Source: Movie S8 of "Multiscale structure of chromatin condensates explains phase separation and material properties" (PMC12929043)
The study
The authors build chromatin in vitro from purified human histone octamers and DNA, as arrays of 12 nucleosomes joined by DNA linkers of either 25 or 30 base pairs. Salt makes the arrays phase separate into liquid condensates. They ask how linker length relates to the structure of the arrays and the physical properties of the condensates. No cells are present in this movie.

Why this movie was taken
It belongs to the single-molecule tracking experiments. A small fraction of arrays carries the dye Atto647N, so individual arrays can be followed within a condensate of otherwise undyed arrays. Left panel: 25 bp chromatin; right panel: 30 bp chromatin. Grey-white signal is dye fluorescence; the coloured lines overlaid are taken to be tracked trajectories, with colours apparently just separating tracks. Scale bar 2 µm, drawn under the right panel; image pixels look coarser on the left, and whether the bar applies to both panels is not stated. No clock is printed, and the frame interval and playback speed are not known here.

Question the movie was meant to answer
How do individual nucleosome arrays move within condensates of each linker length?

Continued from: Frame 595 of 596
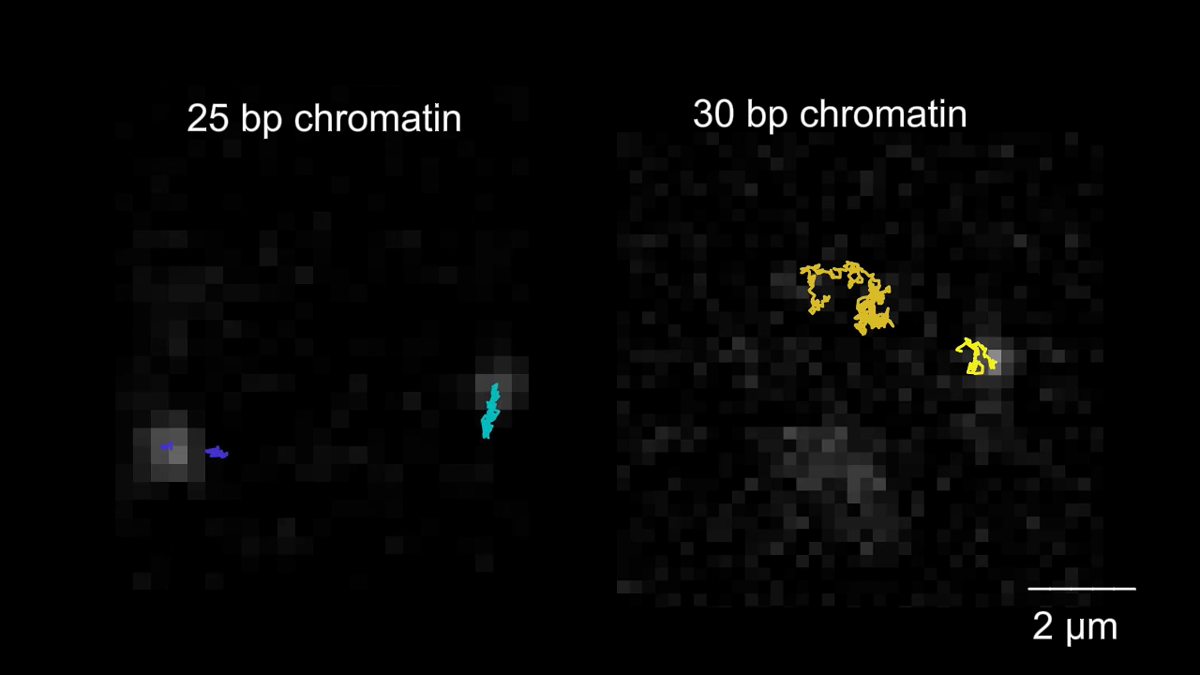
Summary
Each array joins a salt-stabilised network of many weak, reversible contacts, probably made by histone tails and nucleosome faces. Thermal motion moves an array onward as contacts break and re-form. Times are frame numbers only.

In both liquids, arrays first jostled within about 0.3 µm (frames 7–15), for 25 bp barely more than the error of locating a spot. From frame 25, 30 bp signals separated, merged and changed places; one array travelled and reversed by 129, two overlapping arrays parted by 203, and one travelled about 1.2 µm and was lost in haze by about 222 while a neighbour lingered. The longest clean journey came by 583, when an unbroken 30 bp track widened to about 1.7 µm.

The 25 bp arrays mostly went dark and returned at the same sites (67–145), then crept a few tenths of a micrometre (355–431), with a probable relocation by 279. Total labelled signal fell to about a third at 25 bp and about half at 30 bp, mostly in the first half, then levelled off as new spots kept appearing; bleaching and movement in and out of focus probably both contribute.

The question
Largely answered per image, not in real time. Arrays of both linker lengths move by irregular, reversing steps, and nothing suggests directed transport. At 30 bp, mean squared displacement rises in proportion to lag out to 16 images, as in ordinary diffusion, at about 0.3 camera pixels squared per image. At 25 bp it is a small constant, mostly location error, plus slow growth of about 0.03–0.06: roughly five to ten times slower, with no plateau over that range, so slow creep describes it better than permanent trapping. The spot pattern itself also persists longer at 25 bp: image correlation falls from 0.87 to 0.55 over 32 images, against 0.70 to 0.20 at 30 bp. Both condensates advance at almost the same number of images, and blurred spots have the same width in camera pixels although the 25 bp pixels are drawn 1.4 times larger, so 25 bp distances in the notes are probably overestimates. Even taking the bar at face value for both, 30 bp arrays spread about 2.5 to 5 times faster per image. Other work agrees: 30 bp-type linkers speed condensate recovery three- to fivefold, probably because stacking within arrays leaves weaker contacts between them (PMC12238351). Unknown are the real interval per image, and so absolute diffusion coefficients; molecules are few, and tracking sometimes mixes arrays.

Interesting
1. Arrays within one condensate differ in mobility: at 30 bp, one middle array (125–142) hardly moves while others travel. Spread between 30 bp tracks modestly exceeds that of simulated uniform diffusion; at 25 bp the excess is larger but inflated by mixed tracks. Contact density may vary locally, or arrays may switch states; the apparent pause and release by 583 does not by itself require switching. Moderate to low confidence; test with many long tracks.

2. The 25 bp sites outlast individual detections, with signals returning in place (67–145) and later creeping (355, 595). The surrounding network could rearrange slowly and carry arrays with it, but arrays visible together show almost no shared motion over 5 to 10 images. Moderate for site memory, low for shared creep; test with two-colour arrays over longer times.

3. Broad haze in 30 bp chromatin gathers into trackable spots and disperses again (129, 583–595). A fast population may be missing from the tracks, which would then underestimate mobility. Low confidence, since movement in depth looks similar; test with shorter, strobed exposures, three-dimensional tracking and photobleaching recovery at matched settings.

